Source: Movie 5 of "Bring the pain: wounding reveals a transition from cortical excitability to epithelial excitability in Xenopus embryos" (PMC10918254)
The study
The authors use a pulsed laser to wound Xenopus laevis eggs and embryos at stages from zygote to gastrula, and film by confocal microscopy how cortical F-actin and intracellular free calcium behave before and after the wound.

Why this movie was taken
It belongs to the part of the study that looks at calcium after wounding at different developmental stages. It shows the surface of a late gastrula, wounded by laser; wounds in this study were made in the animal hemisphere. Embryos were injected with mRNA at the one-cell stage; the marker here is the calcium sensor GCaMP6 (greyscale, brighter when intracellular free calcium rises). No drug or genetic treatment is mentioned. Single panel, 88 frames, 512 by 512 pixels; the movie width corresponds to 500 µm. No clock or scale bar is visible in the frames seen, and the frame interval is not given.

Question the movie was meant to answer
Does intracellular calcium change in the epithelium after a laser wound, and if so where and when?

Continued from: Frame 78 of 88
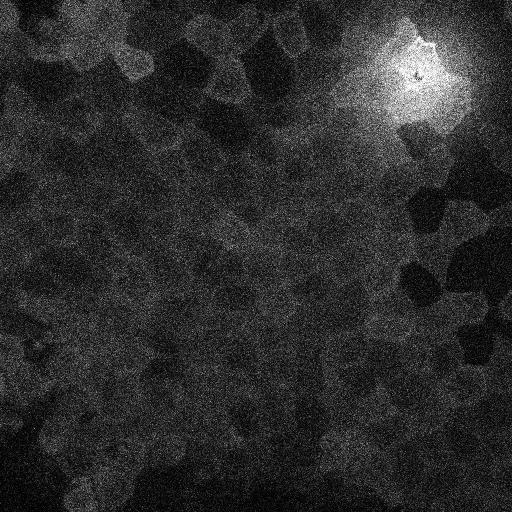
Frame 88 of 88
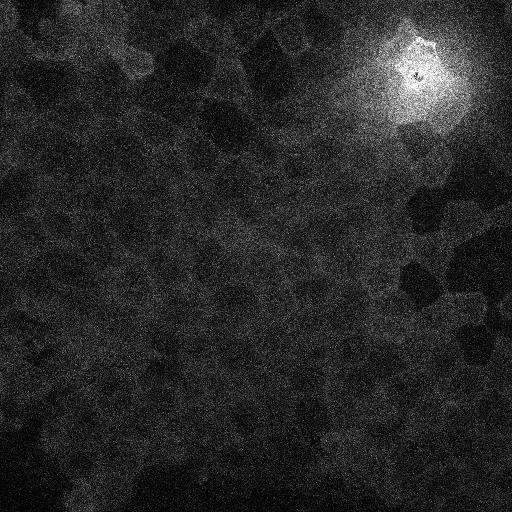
Sustained calcium is now highest in the damaged cell, with its touching neighbours partly recovered and the rest of the epithelium settling towards rest. Over these ten frames the elongated arm loses more of its excess and nearly blends into the sheet, and GCaMP6 fades gradually in the outermost cell. The core around the defect stays intense and is about 50 to 60 µm across, roughly one cell with its glow. This supports a leak or signal that still feeds the injured cell and only weakly holds up its neighbours, although scattered light exaggerates what remains in them.

Elsewhere the signal falls only slightly, with no second wave or flash, as expected when pumps and leak approach balance again. About a tenth of each cell's rise is still left, so recovery is close but not complete; slow bleaching and a small focus change may affect that figure.

The defect barely changes, the dark spots at the damaged cell's edge persist, and surrounding borders do not move inward.

The movie thus shows a calcium wave that largely clears, followed by persistent calcium at the wound. The defect inside the damaged cell narrowed early but has not visibly closed when recording ends.

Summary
The outer epithelium is a sealed sheet in which each cell's pumps hold cytosolic calcium low against external calcium and internal stores. Through frame 13, GCaMP6 shows no flash and the tissue does not move. In frame 14 calcium rises in one cell beside the sensor-poor flank, next to a blurred glow that is probably a by-product of the laser strike. By frame 16 the rise is spreading into neighbours.

A wave then crosses the sheet cell by cell, at about 45 µm per frame in frames 16–19, 25 by frame 23 and about 4 after frame 37, reaching 510 to 530 µm from the source by frame 45. Cells out to about 350 µm light almost as strongly as near ones, so each probably renews the signal, perhaps by IP3-driven store release triggered through gap junctions or ATP.

Clearance overtakes release from about frames 35–37 near the wound, frames 37–41 farther out and after frame 43 at the rim, roughly the order of recruitment. By frame 88 about a tenth of the rise remains across most of the sheet. The damaged cell stays high throughout, while its touching neighbours recover slowly and unequally. The dark defect inside it narrows from about 360 µm² at frame 15 to about 40 by frame 60, then barely changes. Surrounding cells are not drawn inward.

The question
Yes, epithelial calcium changes in two ways: a transient wave through most of the visible sheet, and a sustained rise at the wound. Frames 1–13 give the quiet baseline, 14–16 the onset, 16–45 the spread and about 37–88 the recovery, with the lasting local rise clearest from frame 49.

The movie answers where and whether clearly, but when only partly. Without a frame interval, order is known but seconds and true speed are not. No hole is seen opening, so injury is inferred from the glow, local onset, defect and outward spread. The single-intensity sensor gives no concentrations, sensor-poor cells cannot be judged, and the curved edge hides the wave's full extent.

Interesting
The front slows in the way a diffusing trigger would: the square of its distance grows almost steadily with frame number in frames 17–27. A weakening relay or curved surface could look similar, so pace alone does not prove a self-renewing wave. In the study's difference movie, two calcium waves meet and do not pass through each other, as expected if each leaves cells unable to respond again at once. The messenger may also differ between tissues: Drosophila wound waves need gap junctions (PMC3629559), while waves from torn corneal cells resist blockers of gap junctions and ATP (PMC11023258). Gap-junction blockers, apyrase and IP3-receptor inhibition would test this here.

Cells differ in responsiveness: in frames 21–30 some rise after cells farther from the wound. Thresholds or coupling may vary, with the signal going around slow cells. I am confident of the delay, not its cause. A co-injected red reference would correct for sensor content.

The damaged cell keeps its calcium while the neighbour across an existing border recovers, so the step between them deepens. High calcium can close gap junctions through calmodulin (PMC11432632), which would isolate the damaged cell, but the neighbour's pumps may simply win. Dye transfer before and after wounding, and calcium-free medium, would help separate these.

Pale cell margins and darker centres, clear in frames 1 and 27, fade by about frames 45–52 and return only partly by frame 88. In the study's gastrula F-actin movie, apical F-actin rises across the field after wounding and cell borders later stand out again, so a shared cortical response is possible; focus or scattered light could also explain it. GCaMP6 and F-actin imaged together, with z-stacks, would distinguish them.

